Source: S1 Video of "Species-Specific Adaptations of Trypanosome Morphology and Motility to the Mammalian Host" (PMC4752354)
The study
The authors use high-speed microscopy to compare the swimming of four livestock parasites, Trypanosoma vivax, T. brucei, T. evansi and T. congolense, in blood from different hosts, in media of different viscosity and among micropillars.

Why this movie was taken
It illustrates how single-cell paths are traced and sorted into motility types. It shows T. vivax (strain not stated) in a fresh, undiluted wet film of mouse blood, among blood cells. The image is greyscale; no fluorescent marker is mentioned. Single panel. The added white lines are traced swimming paths; the posterior tip of the cell was tracked. The black circle is 25 µm across, roughly one body length, and serves as a reference for how far a cell moves; there is no other scale bar. The yellow words are the authors' labels for motility types. Videos in this series were recorded at 500 frames per second for up to 16 s; the playback speed and the time span of this file are not stated.

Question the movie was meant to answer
How do individual T. vivax cells move through mouse blood over seconds, and how far does each one travel?

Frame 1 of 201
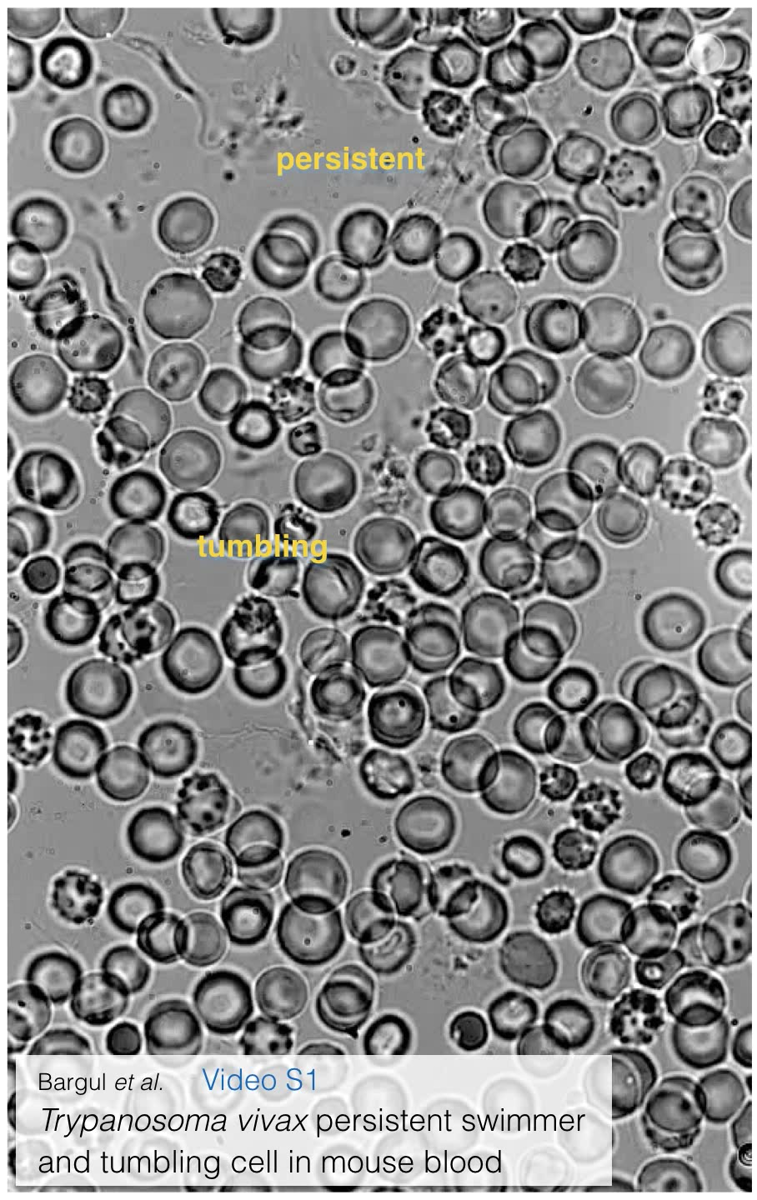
The system is an extracellular blood parasite, *Trypanosoma vivax*, swimming through a crowd of mouse red cells. Each trypanosome is a slender cell with one flagellum attached along its body and running to the anterior end. In trypanosomes generally, dynein-driven bending waves usually start at the flagellar tip and travel backward, deforming the whole cell and pulling it forward, flagellum first; reversed, base-to-tip waves can turn the cell around. At this scale viscosity dominates, so a cell stops almost as soon as its beat does, and net travel depends on sustained, consistently directed waves. Tracking the posterior tip tests whether a cell turns its beating into distance or spends it reorienting on the spot.

At this starting point the red cells form a loose, partly overlapping layer with plasma-filled gaps, leaving both open lanes and obstacles that a parasite might push against. Many are smooth discs, while others are spiky, crenated echinocytes, probably a response to the wet-film conditions. Two thin, wavy cells at the upper left look like trypanosomes, and another slender, bent form lies against red cells at the edge of a gap below the "tumbling" label, beside a small tracking mark. No path has built up yet, so the motility labels are the authors' classification, not something this frame shows.

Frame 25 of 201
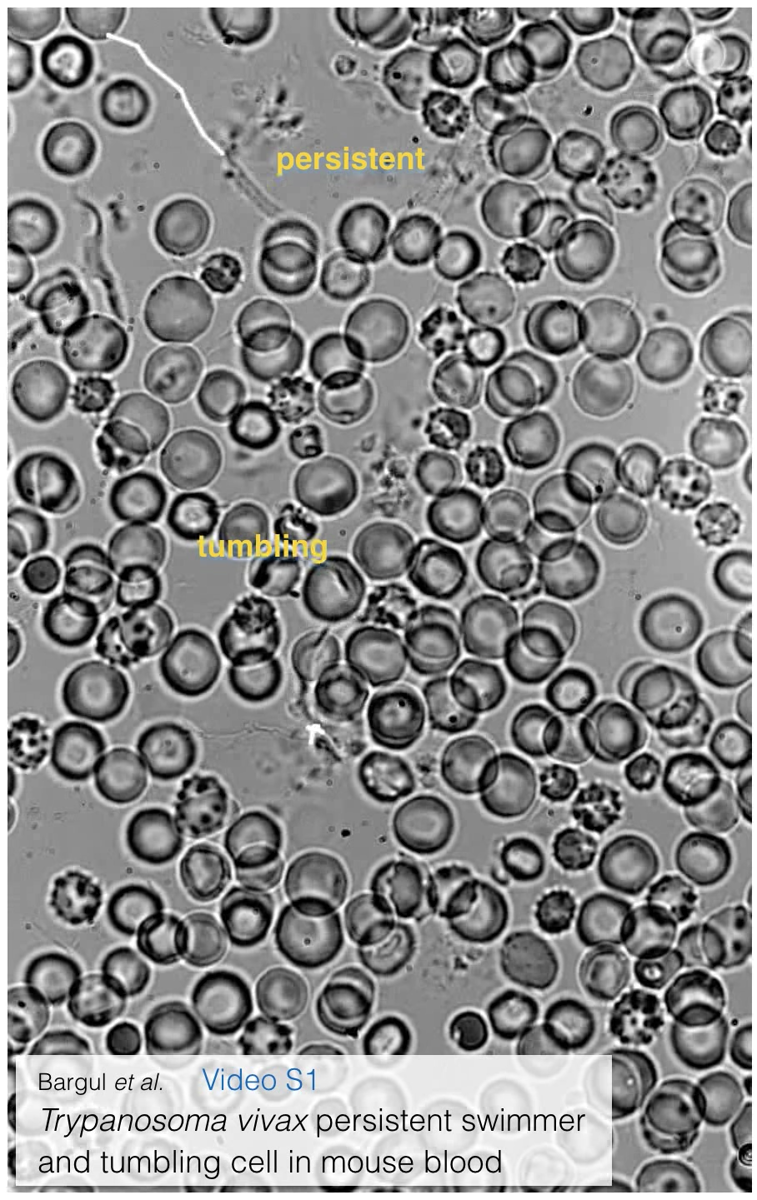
The upper *T. vivax* cell is turning its flagellar beat into sustained travel. It swims out of the open plasma lane with its thin anterior end leading, and the path ends at its trailing posterior tip, as expected for tip-to-base waves pulling the cell flagellum first. Its body reshapes along the way, yet the slightly zigzag path keeps one heading over about 21 µm, nearly one body length. No cell moves at first, which looks like a held opening image rather than a pause in beating. The swimmer's front now reaches an overlapping pair of red cells, which shift as it arrives, so it is probably pushing against them.

The tracked tumbling cell also stays active, but its posterior tip traces only a small knot at the gap edge. A neighbouring red cell looks narrower, squeezed or tilted, perhaps by the writhing parasite. Its waves probably change direction or are blocked by neighbours; these frames cannot tell which. The untracked cell on the left flexes strongly and creeps only a few micrometres, its thin end first, so it covers less ground than the persistent cell.

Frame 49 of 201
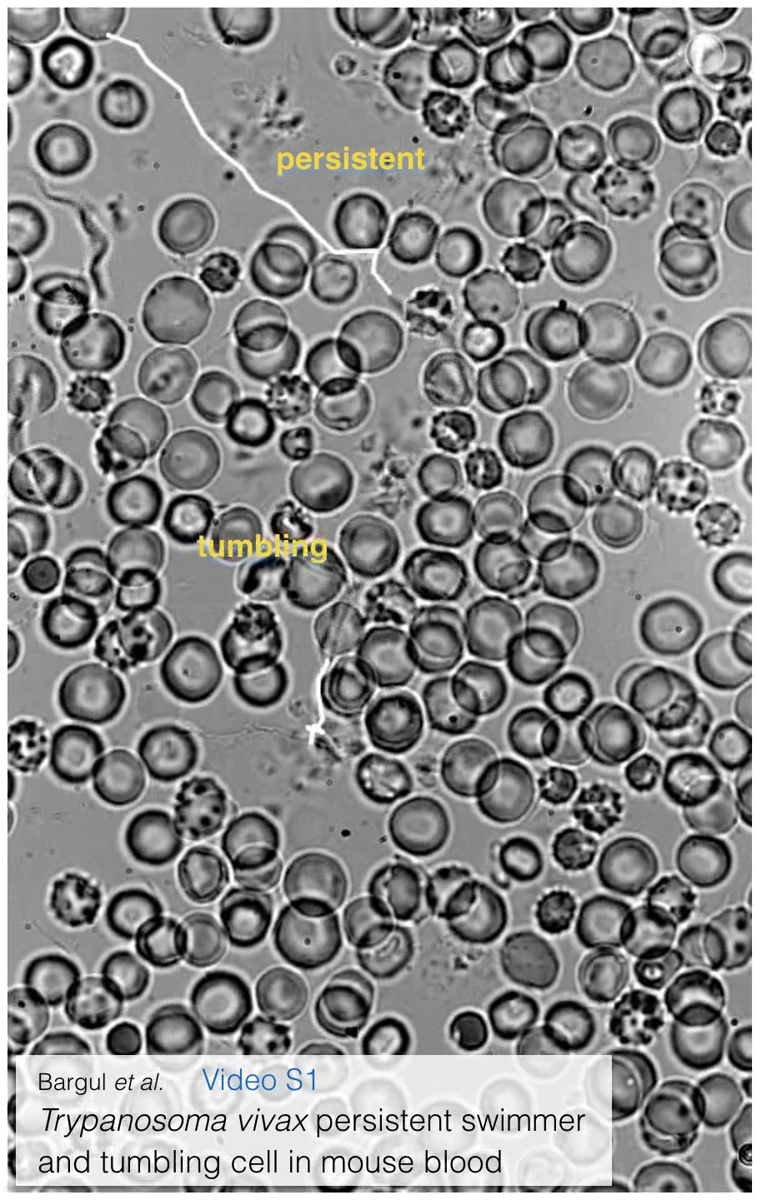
The persistent *T. vivax* cell now carries its forward swimming into the crowd, steering between red cells rather than being stopped by them. Its anterior end slides past the overlapping pair into a narrow plasma channel, the body bending to follow. Its posterior tip makes a short sideways jog, then resumes the original diagonal heading, now about six red-cell diameters from the start. The sidestep probably reflects the body being deflected by its neighbours while tip-to-base waves continue, since no reversal is visible. Red cells beside the route shift slightly, consistent with contact or dragged plasma.

The tumbling cell's posterior tip leaves its knot and moves about one red-cell diameter along the adjacent cells. This could be a brief swim or the body swinging round; the tip alone cannot distinguish them.

At the left edge, what looks like another slender trypanosome pushes in among red cells; one bends and narrows while a neighbouring pair turns, showing how compliant these obstacles are. The nearby untracked parasite keeps undulating almost in place.

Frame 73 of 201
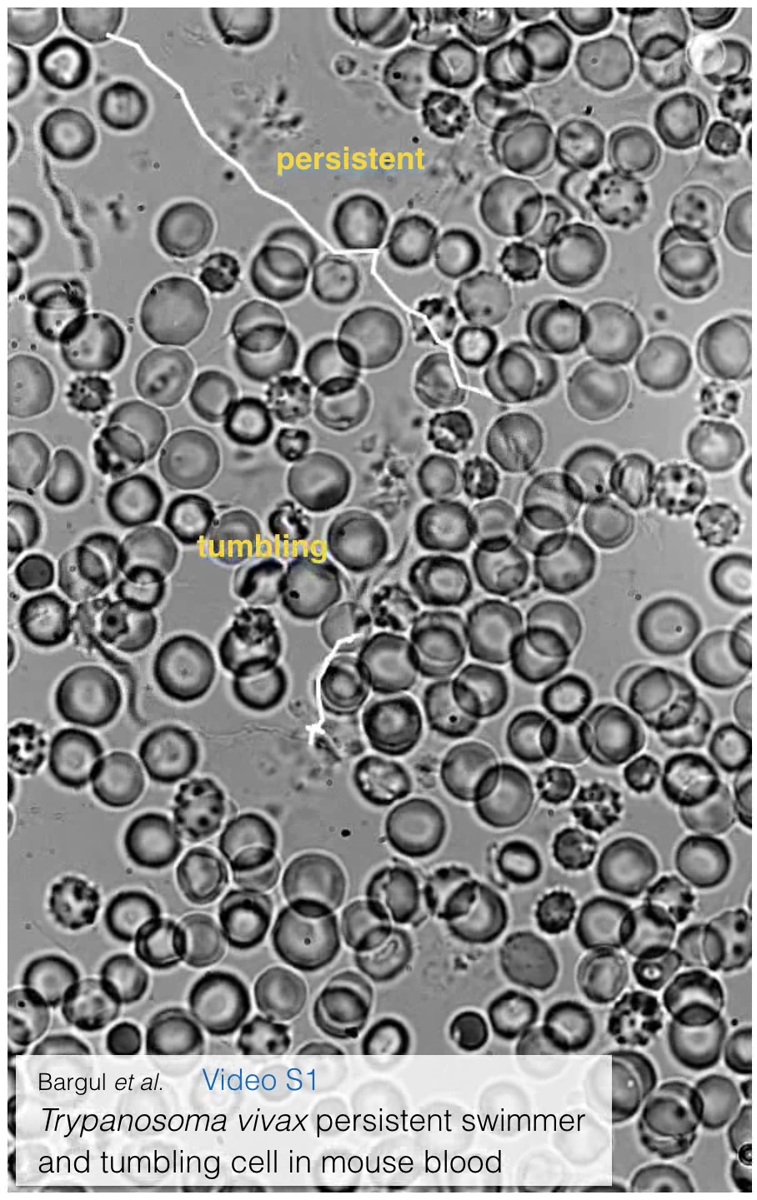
The persistent *T. vivax* cell keeps converting its beat into distance even in dense red cells. Its posterior tip advances about two more red-cell diameters, passes a crenated cell, then jogs sideways, probably because the body is following gaps. Red cells along this route shift and one ahead looks creased where the slender front reaches it, consistent with the parasite pushing through or over it.

The tumbling cell now appears to be creeping forward: its wavy body extends up between red cells while its posterior tip follows, curving around a neighbour. That favours a slow, brief swim over the body merely swinging round, but it covers less ground than the persistent cell.

The untracked parasite at the left edge also swims with direction, threading several red-cell diameters to a crenated cluster and emerging beyond it. An overlapping pair separates as it passes, and one member stays crescent-like, either tilted or still deformed. The upper-left parasite keeps flexing with little travel, so activity alone does not guarantee progress.

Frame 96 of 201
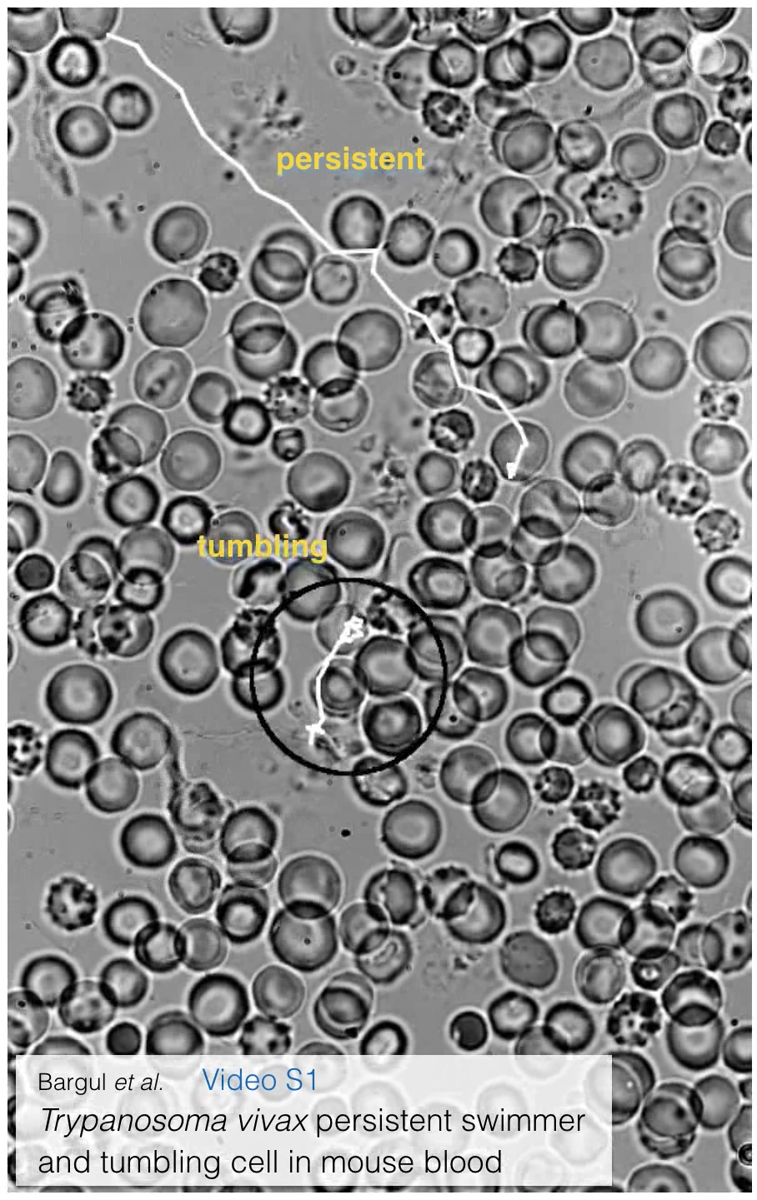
The two tracked *T. vivax* cells now differ clearly in how much distance their beating yields. The tumbling cell's brief swim has ended: its posterior tip zigzags into a second small knot among the red cells, and its whole path fits inside the 25 µm circle, with about 15 µm from start to end. Its flagellum probably still beats, but with reversals or with its body blocked by neighbours.

The persistent cell has gone roughly 75 µm, about three body lengths. It rounds another red cell, turns more steeply, then slows, its posterior tip jittering late in the interval. Its body threads overlapping cells ahead, and its thin anterior end already shows faintly in the plasma gap beyond them, so the front has found an exit that the rear does not follow. Persistence evidently includes short stalls.

The untracked parasite below the left-hand cluster crosses plasma quickly, passes over or under a smooth red cell, then slows against a crenated one. That cell's outline and spikes change as the parasite works against or across it, though the overlying body accounts for some of this.

The upper-left parasite, until now nearly stationary, begins to travel. It swims about 10 µm through the plasma lane toward the top edge, thin end leading, and a red cell beside it shifts against its neighbour as it passes. A cell that was flexing almost in place can thus start to make progress.

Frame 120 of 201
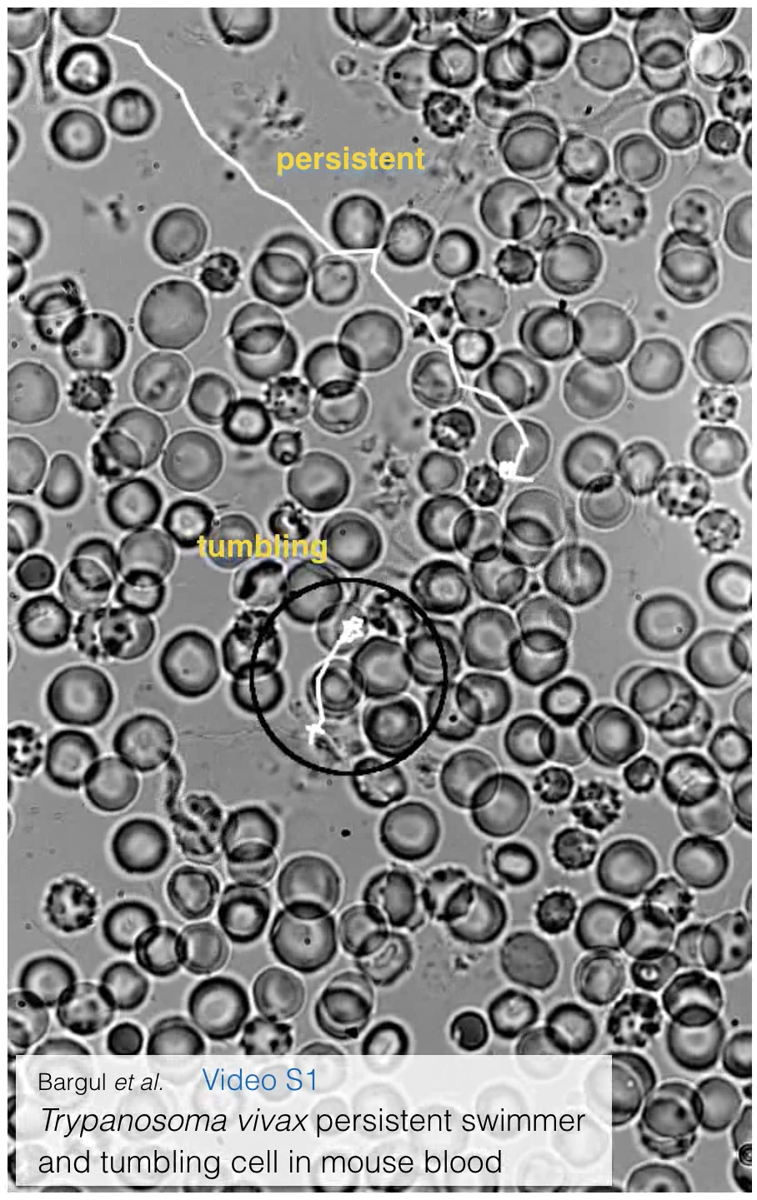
The persistent *T. vivax* cell stays stalled at its rear while its front gives up one route and finds another. Its posterior tip ties a knot only about 2 µm across for most of the interval. Meanwhile the thin anterior end, which had reached the plasma gap beneath the overlapping cells, draws back out of view; the body then lies as a moving crease across the nearest red cell and, late in the interval, swings round that cell's side and over the next one. The posterior tip then jogs about 3 µm toward the new route. The flagellum therefore keeps working throughout, probably with brief reversals or with the body folding against its neighbours. Over a short window a persistent swimmer can look like a tumbler; what separates them is the longer path.

The tumbling cell's posterior tip only thickens its second knot. A thin, curved process above it, probably its anterior end, changes shape beside neighbouring red cells, supporting continued beating without net travel.

The lower-left parasite keeps flexing against its crenated red cell, whose spikes seem to rearrange, but neither gets far. The upper-left parasite continues its slow swim, gaining another 12 µm or so and slipping between red cells at the top edge.

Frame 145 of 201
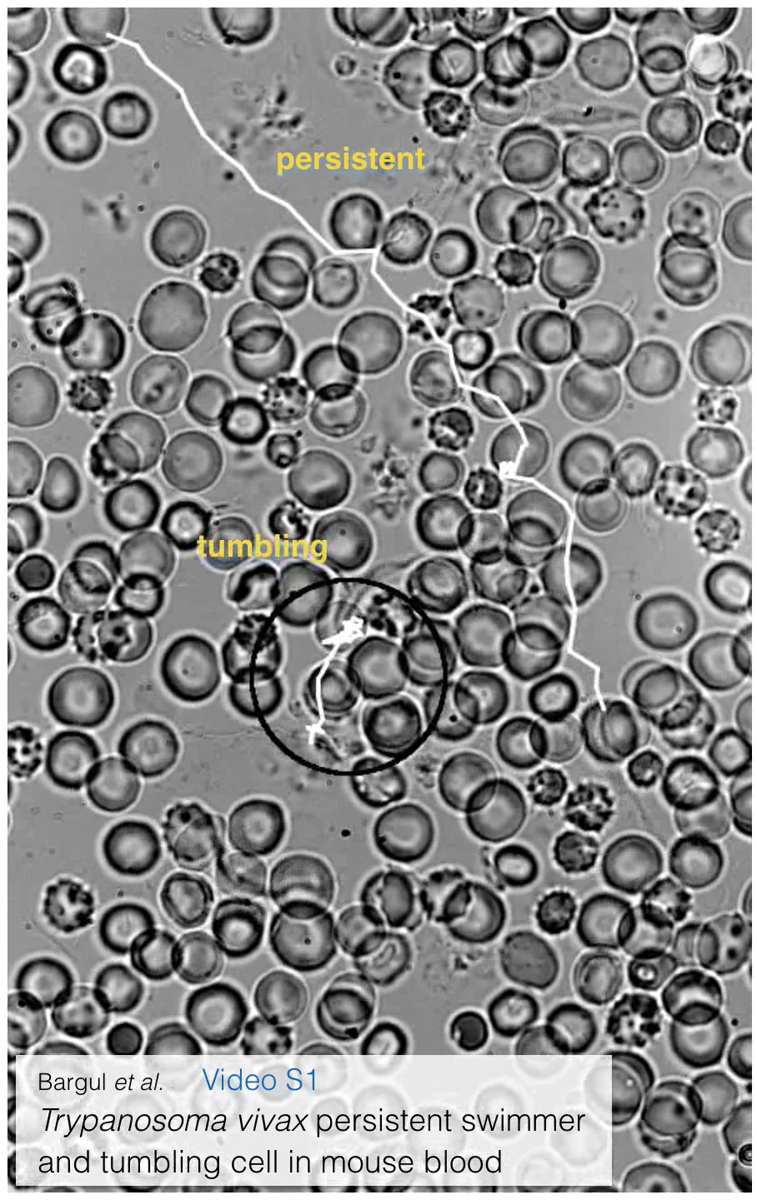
The persistent *T. vivax* cell has escaped its stall and is again turning its beat into steady travel. Its posterior tip leaves the knot and follows the route its front opened, running along the border between packed red cells and an open plasma gap, where the thin, wavy front is briefly visible leading. It gains roughly 30 µm, slowing as it re-enters overlapping cells, one of which becomes creased. Its net distance is now about 105 µm, over four body lengths. The stall was probably a search for a passable gap, with an easier lane then letting the same forward beat work.

The tumbling cell makes one sideways excursion of a few micrometres, then returns to its knot. A thin process, probably its anterior end, reaches a neighbouring red cell whose outline distorts, so force is still produced without net progress.

The lower-left parasite also breaks free, sliding over or under its echinocyte and separating an overlapping red-cell pair beyond. The echinocyte, oval and evenly spiked before contact, is now rounder and smoother on one side. It was probably rolled or reshaped by the passage and has not simply sprung back to its earlier form. The upper-left parasite has left through the top edge, while a faint slender cell, probably another trypanosome, undulates in the plasma gap at the upper right with little travel.

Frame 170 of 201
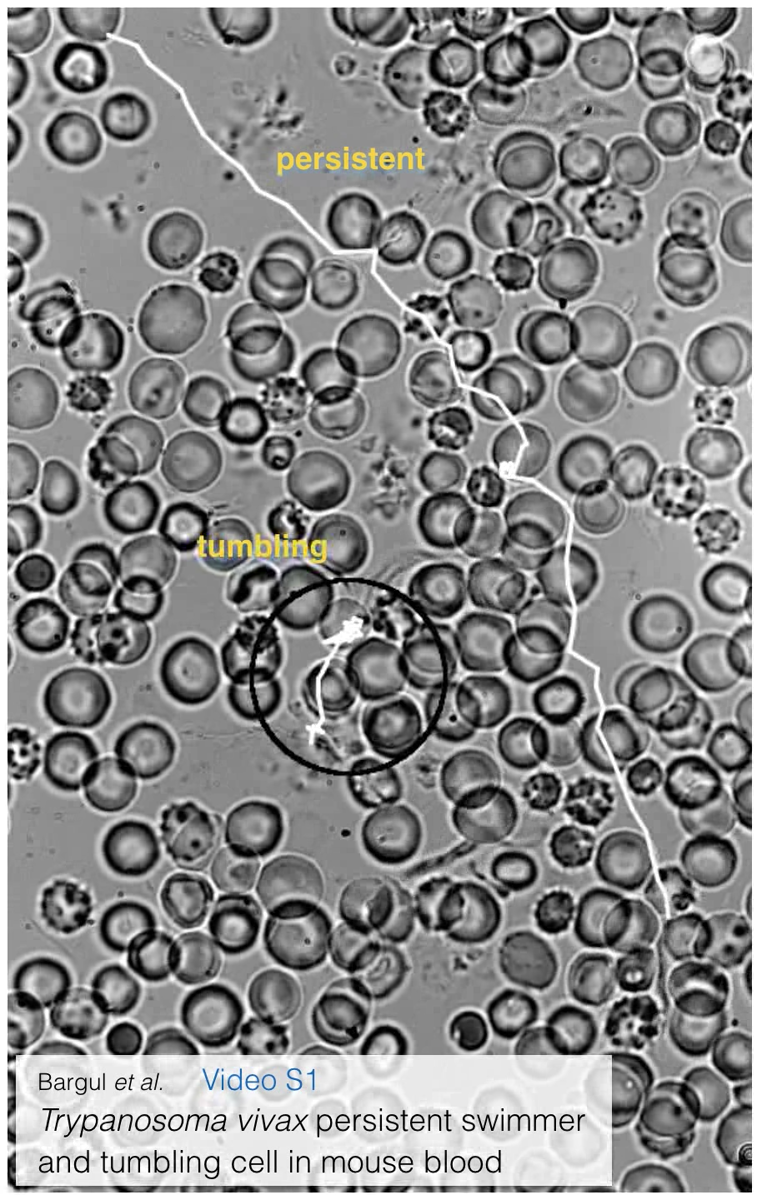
The persistent *T. vivax* cell keeps one forward heading through a new stretch of mixed plasma and packed red cells. Its posterior tip gains about 27 µm, bringing net travel to roughly 130 µm, over five body lengths. It barely advances at first, then surges, slows beside a smooth red cell and moves on. The slender, bent front leads through a plasma gap and between that red cell and a crenated one, which narrows and turns as the body passes. Tip-to-base waves probably continue throughout, with speed set largely by how tightly neighbours constrain the body.

The tumbling cell's posterior tip only adds to its second knot, so it remains within about one body length of its start.

The lower-left parasite, apparently the one that broke free earlier, emerges from overlapping cells, crosses open plasma and bends its front sharply toward another red-cell pair. One member's outline and shading change as the front reaches it, suggesting contact. A flexible body thus lets the swimmer redirect at obstacles without tumbling.

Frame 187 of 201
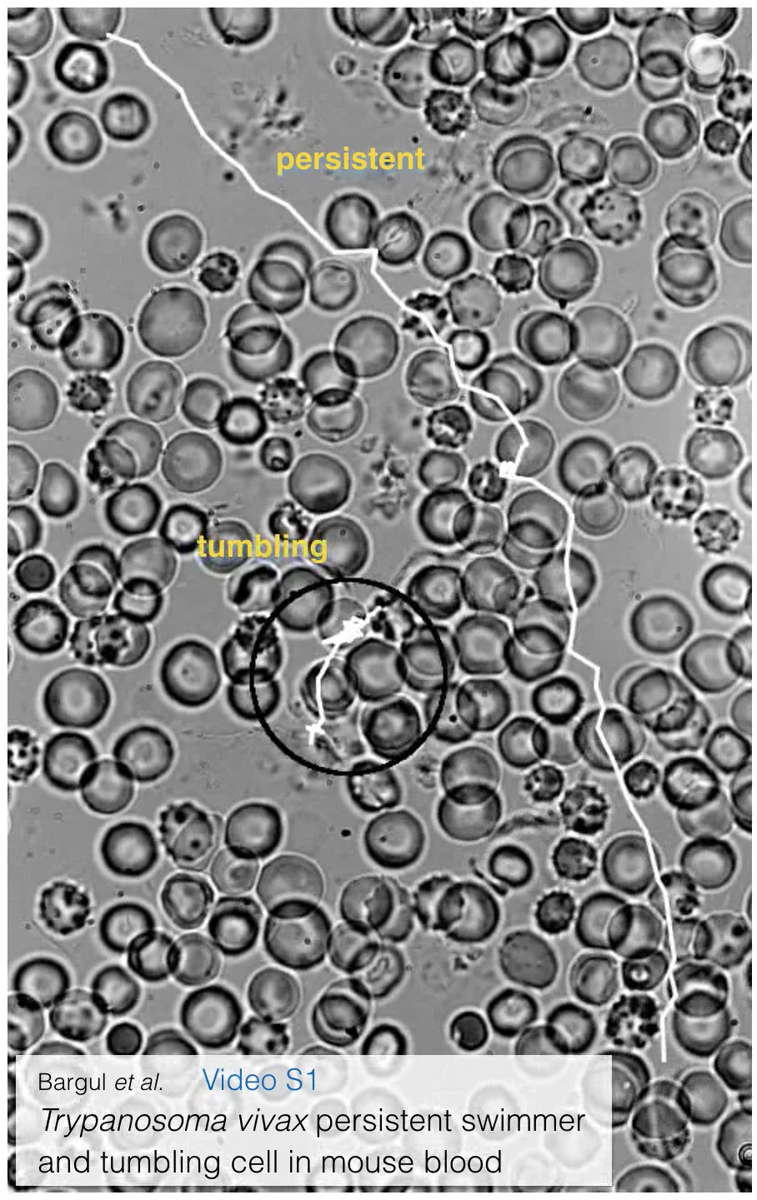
The persistent *T. vivax* cell keeps its beat coordinated in one direction and swims on through a narrow plasma channel between an echinocyte and an overlapping red-cell pair. Its wavy body stretches far ahead of the tracked posterior tip, front leading, and reaches the next overlapping cells, which become streaked as it crosses them. The tip gains nearly 20 µm, slowing midway and then surging out, while the channel's neighbours shift little, so this gap probably guides the parasite more than it resists it. Net travel is now about 150 µm, roughly six body lengths.

The tumbling cell's posterior tip at last leaves its second knot, in a short straight move of a few micrometres toward a neighbouring echinocyte. It ends about 19 µm from its start, still inside the 25 µm circle: roughly an eightfold difference from the persistent cell in the same blood. Whether this begins another short swim cannot be told, because motion stops there.

The lower-left parasite slides past the red-cell pair and swims as a wavy band toward two crenated cells, meeting one that shifts and turns slightly, probably from its push.

All cells look unchanged at the end, probably a held closing image, so this says nothing about whether beating stopped.

